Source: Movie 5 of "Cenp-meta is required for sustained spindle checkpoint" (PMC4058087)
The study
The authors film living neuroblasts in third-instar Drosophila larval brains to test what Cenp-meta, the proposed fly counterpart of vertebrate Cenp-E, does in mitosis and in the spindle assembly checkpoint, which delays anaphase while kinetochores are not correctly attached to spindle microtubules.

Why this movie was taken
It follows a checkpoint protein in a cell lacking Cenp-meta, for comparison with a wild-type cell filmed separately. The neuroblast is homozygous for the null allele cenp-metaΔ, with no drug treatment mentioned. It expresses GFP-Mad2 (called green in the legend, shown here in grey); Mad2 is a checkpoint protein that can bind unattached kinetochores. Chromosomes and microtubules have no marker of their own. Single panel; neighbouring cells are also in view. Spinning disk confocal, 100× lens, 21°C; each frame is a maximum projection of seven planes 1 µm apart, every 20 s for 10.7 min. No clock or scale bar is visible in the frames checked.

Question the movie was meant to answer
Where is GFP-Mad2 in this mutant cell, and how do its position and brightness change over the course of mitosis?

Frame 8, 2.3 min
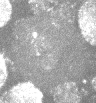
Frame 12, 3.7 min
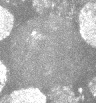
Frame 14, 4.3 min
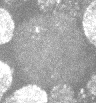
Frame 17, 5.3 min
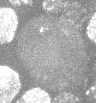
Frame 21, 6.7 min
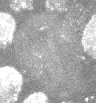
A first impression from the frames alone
One Mad2 focus outlasts probable anaphase and persists into furrowing. Seen: after the mid-cell spots clear by about 3.0 min, one compact focus stays bright, survives spindle-end separation (about 4 to 5 min) and furrow onset (about 6.3 min), and is distinct until 7.4 min. Known: Mad2 on unattached kinetochores helps inhibit APC/C, and Cenp-E-type motors bring polar chromosomes to the equator. Inference: one polar kinetochore or small group may signal too weakly without Cenp-meta to hold the cell, or the focus may be Mad2 parked at a pole without checkpoint activity. Neither the focus's identity nor the anaphase time was seen directly.

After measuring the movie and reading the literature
Checkpoint protein lingers as a mutant cell divides
In a fly brain stem cell lacking the motor protein Cenp-meta, one bright spot of the checkpoint protein Mad2 stays near one end of the cell while the cell elongates and starts to pinch in two, which is exactly what the authors arrow in their Figure 3B.

Untested first: no movie of this paper that I opened shows Mad2 together with a kinetochore, centrosome or cyclin B marker. What the focus sits on, whether it signals, and why the cell exits cannot be settled from this movie.

Cells delay chromosome separation while any kinetochore lacks proper attachment, and Mad2 marks such kinetochores. In this neuroblast without the Cenp-E-like motor Cenp-meta, most Mad2 spots clear by 3.0 min. One focus remains, 9-19 noise units above its surroundings from 2.3 to 7.3 min and gone by 8.0 min. A weaker spot elsewhere persists throughout, so 'single' is too strong. Anaphase is judged only from cell shape, furrowing and the two nuclei visible by 10.4 min.

A persisting focus is present in 3 of 3 mutant cells opened with Mad2 or BubR1, and in 0 of 2 wild-type cells. Linked at z>6 it lasts 14 and 11 frames in the two Mad2 mutants and 1 frame in the wild type. Foci implanted in the late wild-type frames at 0.8 of prometaphase height are found in 86% of trials, at 0.6 in 45%, so this absence is useful but rests on one cell. In the BubR1 mutant the focus lies in a Rod-positive body and outlasts separation of the main groups before fading; in wild type BubR1 is gone once the groups are apart.

The best reading is a polar chromosome's kinetochore or kinetochores keeping checkpoint proteins during exit. The kinetochore identity is inferred from the BubR1/Rod cell. The main rival is protein gathered beside a pole. I first counted the one-sidedness against that rival, but the cyclin B movie shows a one-sided Rod focus beside one pole in the mutant, so that argument is withdrawn. Whether Cenp-meta strengthens the signal or too few kinetochores are signalling is also open: colchicine PSCS (6.82% versus 0.18%) and the asp double mutant favour a direct role, while the nearly equal colchicine mitotic indices (6.54 versus 6.44) do not.

None of this is new. The paper states that Mad2 stays on kinetochores of polar chromosomes in mutant cells entering anaphase and until late anaphase, citing this movie, and Fig. 3B arrows this focus. BubR1 with Rod, cyclin B decline and colchicine are there too. In HeLa slippage, by contrast, kinetochore MAD2 falls before exit. What is added is a duration and the remark that Fig. 3B's stages cannot come from the kinetochore criterion in Methods. The observation is right, the mechanism untested here, and the discovery value low.

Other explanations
(a) Mad2 accumulated at or beside a pole after poleward streaming, about 17%. For: the paper says Mad2 streams poleward; in Movie 11 (1 mutant cell) a one-sided Rod focus, z 12-27 in frames 14-46, lies about 3-4 px from the lower cyclin B-marked pole spot in most frames where that spot was the one picked. Against: absence from 1 of 1 WT Mad2 cell, though WT streams too; Movie 8's Rod-positive body. But Rod itself streams, so Rod overlap is not proof of a kinetochore. Not excluded.
(b) Graded checkpoint: too few unattached kinetochores, no direct Cenp-meta role; about 40% as the cause of exit. For: cited by the authors. Against: Table 1, colchicine 60 min PSCS 6.82% mutant versus 0.18% WT; asp mitotic index 7.40 versus 3.48 in the double mutant. The colchicine mitotic index is nearly the same, 6.54 versus 6.44, which cuts the other way.
(c) Residual Mad2 after cyclin B is already low. Compatible with either cause; untested.
(d) Noise, drift or display artefact, under 3%: 16 consecutive tracked frames.
(e) Cell not in anaphase at 4-5 min, under 10%: it later furrows and forms two nuclei by 10.4 min; exact onset unknown.

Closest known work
PMC4058087 (source; opened): same movie, same focus, same inference. Left as new: only the frame-by-frame duration and height. PMC7098889 (opened at selected passages): HeLa slippage from drug arrest with loss of kinetochore MAD2 before exit; differs because here a Mad2 focus remains visible, with no drug. PMC5155540 (not opened, opening lines only): Drosophila BubR1 mutation affecting the checkpoint; no persistent focus in the lines shown. Collin 2013 and Dick & Gerlich 2013 (graded checkpoint): known here only through the source Discussion, not returned by my search.

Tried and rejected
Noise: rejected. WT has the same focus: not found, 0 of 1 Mad2 cell; the implant control shows a focus of 0.8 or more would usually be seen but one of 0.6 would often be missed in a single frame. WT measurements against my reading: a WT peak of z 7.4 at frame 22 and 6.6 at frame 26, and a WT run of 5 frames at the looser z>5, starting at frame 46, long after Mad2 spots cleared. Movie 6 also has late peaks, z 9.4 and 7.3 in frames 44-45, far from the focus and unexplained. 'Only spot in the cell': rejected. One-sidedness as proof of a kinetochore: withdrawn after a check. In Movie 11 the automatic pole pick jumps between two lower green spots, so its distances are used only as a rough guide. The fixed mask of a check clips the focus at some frames (14, 20-24); tracked a check is used there.

